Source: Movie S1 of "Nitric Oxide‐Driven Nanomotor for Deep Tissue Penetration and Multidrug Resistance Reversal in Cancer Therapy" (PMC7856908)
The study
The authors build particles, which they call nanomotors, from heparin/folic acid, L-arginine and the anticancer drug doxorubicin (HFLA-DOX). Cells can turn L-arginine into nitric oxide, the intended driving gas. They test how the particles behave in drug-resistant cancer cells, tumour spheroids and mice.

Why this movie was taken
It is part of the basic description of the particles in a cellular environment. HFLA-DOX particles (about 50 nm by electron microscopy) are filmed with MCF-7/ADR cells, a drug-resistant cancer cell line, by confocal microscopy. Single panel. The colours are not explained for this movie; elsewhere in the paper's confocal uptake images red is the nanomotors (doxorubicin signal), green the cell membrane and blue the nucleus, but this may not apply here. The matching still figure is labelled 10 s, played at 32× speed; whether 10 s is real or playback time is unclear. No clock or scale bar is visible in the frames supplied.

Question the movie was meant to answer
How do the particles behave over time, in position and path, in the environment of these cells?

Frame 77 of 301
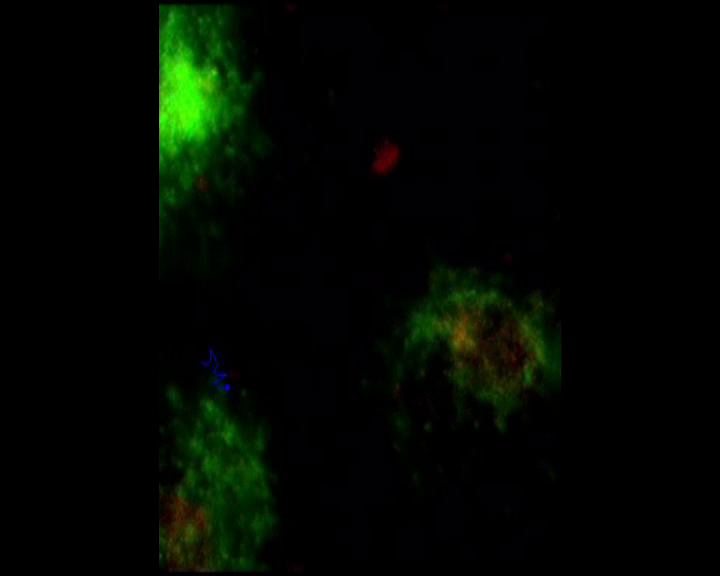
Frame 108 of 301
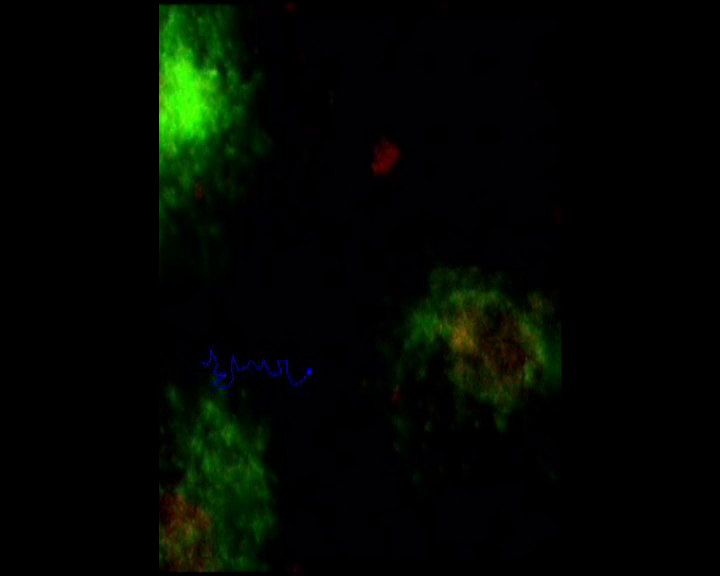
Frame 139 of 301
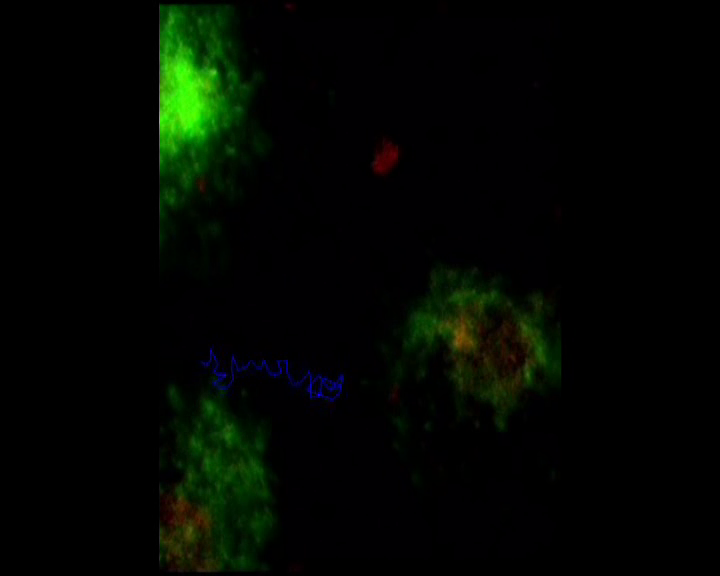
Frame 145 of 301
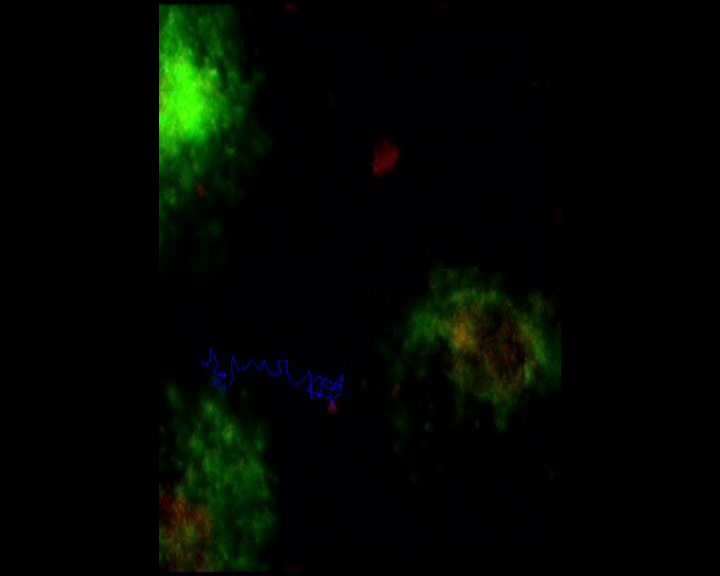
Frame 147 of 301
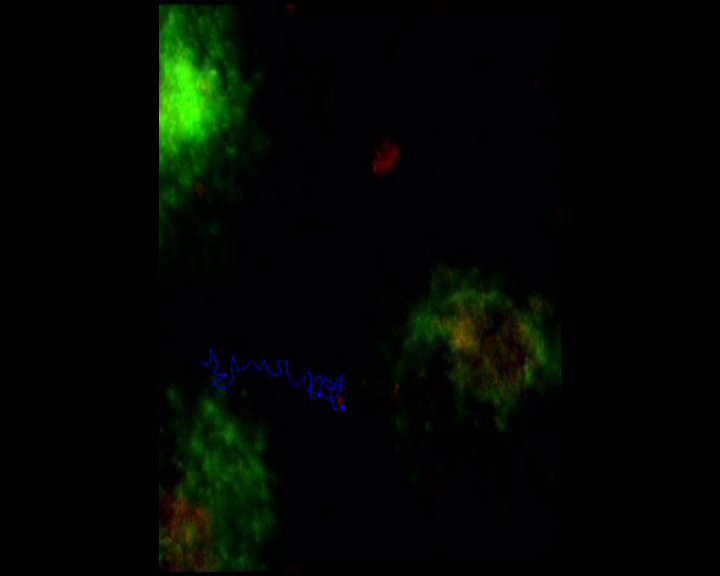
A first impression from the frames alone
Untracked doxorubicin spots may drift in the same overall direction as the tracked particle. Seen: a dim spot near the upper margin of this cell at frames 77-101 is found further toward the same side of the field as the tracked object's travel. Later, spots between the free clump and the cell at 228-256 and at 291-297 also lie successively further that way, if they are one object. Their short-term steps differ, which is why the notes saw no shared direction, but slow drift would only show over long intervals. Inference: fluid convection in the dish could carry several particles on both sides of the cell, without nitric oxide thrust. Identity across the gaps is not established, so this is a lead only.

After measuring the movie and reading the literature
Unmarked specks may drift with the tracked "nanomotor"
In this movie three of three clearly followed unmarked specks end up further in the same direction as the one marked particle, which is too few to prove a shared drift, but sister movies show unmarked material drifting through the dish even where the particles are said not to swim, so liquid flow remains a serious rival to self-propulsion.

What is missing comes first. No inert tracer was filmed, so flow as the cause is untested, and in Movie S1 the spots are too few and too broken in time to prove shared drift.

The question is whether a drug-loaded particle among MCF-7/ADR cells swims on nitric oxide or is carried. Only one particle is marked in S1. Its 50 real images also contain unmarked doxorubicin-bright spots. Three firm segments all end rightward, like the marked particle: A by 3.5 um in four steps, close to the marked mean of 0.88 um per step; B by 1.1 um in six steps; C by 0.5 um in two. Three of three gives p=0.125. B and C are four to five times slower, B reverses in y, and linking B to C is unsafe. Cells shift by at most 0.2 px, so the stage is not the cause.

Other movies add weight. In S9, two of two reliable unmarked particles travel up the field with the marked one; in the second half the nearest moves (+15,-45) px against (+15,-49). Earlier, their headings and speeds differ. In S8, shown as nanomotors not moving among macrophages, 12 of 13 track pieces of red blurred blobs, from about six or seven objects, move right; one goes left; both marked specks stay within 1 px. In S3, with NOS inhibited, an orange blob and a dark rod drift tens of pixels while three of four marked specks stay within 2 px. Whether this drifting material is nanomotor or debris is unknown. S7 speaks against: linked tracks share no direction (p 0.44), with only one faint, post hoc downward object. S2 is not testable.

The paper reads a parabolic MSD as self-propulsion. Fig 1G plots ten HFLA-DOX tracks near one axis, though without visible sense, and compact HF-DOX tracks, which favours the authors unless those particles were stuck. Figs S9, S23, S24 and S26 circle or draw only chosen particles.

PMC6744498, opened, already shows that convection bends the MSD upward and that joint movement reveals it. What is left as new is only its measured occurrence in these movies.

I hold about 60% that flow, perhaps with settling, supplies much of the marked particle's net travel, for S1 and S9 only. Thrust on top of flow is not excluded. Inert beads of equal size in the same dish, with collective drift subtracted, would decide it.

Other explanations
1) Brownian coincidence in S1: about 40% for the S1 spots alone. For: 3 firm segments, p=0.125, B reverses. Against: pattern in S9 and S8. As the account of all movies, about 10%.
2) Nitric-oxide thrust or chemotaxis biased alike for all particles: about 20%, and it can coexist with flow. For: paper's MSD parabola, compact HF-DOX tracks, fewer moving marked specks under NOS inhibitor. Against: suspended material drifts in the inhibitor and macrophage dishes (its identity as nanomotor or debris is unknown, which weakens this).
3) Settling alone: about 5%. For: the S3 rod comes into focus. Against: lateral displacements of tens of pixels.
4) Stage drift: <2%; cells move <=0.2 px (S1), <=1.7 px (S3), <=0.4 px (S7-S9).
5) Compression, overlay leakage or linking artefact: about 3-5%; marked-path peaks were excluded, but weak spots and all gap links are unsafe.

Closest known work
Nearest opened: PMC6744498. Same: simulates convection as a constant shift, shows it curves the MSD upward, says joint movement of all captured particles identifies it, and finds MSD unreliable below 50 tracks (source paper: n=10). Different: simulation and method, not HFLA-DOX or these movies. PMC7856908 (source, opened): same movies, read as self-propulsion; untracked particles not considered. PMC7404610 and PMC6597730: not opened, abstracts only, related enzyme micromotors. Left as new: only the measured drift of untracked material in these particular movies; two searches found no re-analysis.

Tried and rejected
Against or void: whole-field detection swamped by cell flicker. Blue-tip step statistics unreliable after f205, not used. B-to-C as one object rejected. Features at (305,58) and image-edge blobs treated as static. S9 resultant 0.94, p 0.012 not relied on: the five tracks include the marked one and two short pieces near a moving shadow. S8 Rayleigh p 1e-4 not relied on: pieces are not independent, and one went left. S7 linking: 6 tracks, resultant 0.37, p 0.44, no common direction; of the 5 besides the marked one, 3 went down and 2 up, some of it cell texture or overlay. A brightest-point search in S7's upper left gave a faint object (excess 4-7 grey levels) moving from (236,72) f241 to (246,237) f458, downward like the marked particle, but it was chosen after the fact and could not be seen by eye. A static dark feature near (442,501) in S7 does not drift. Corrected from my first report: the S3 blob and rod displacements.

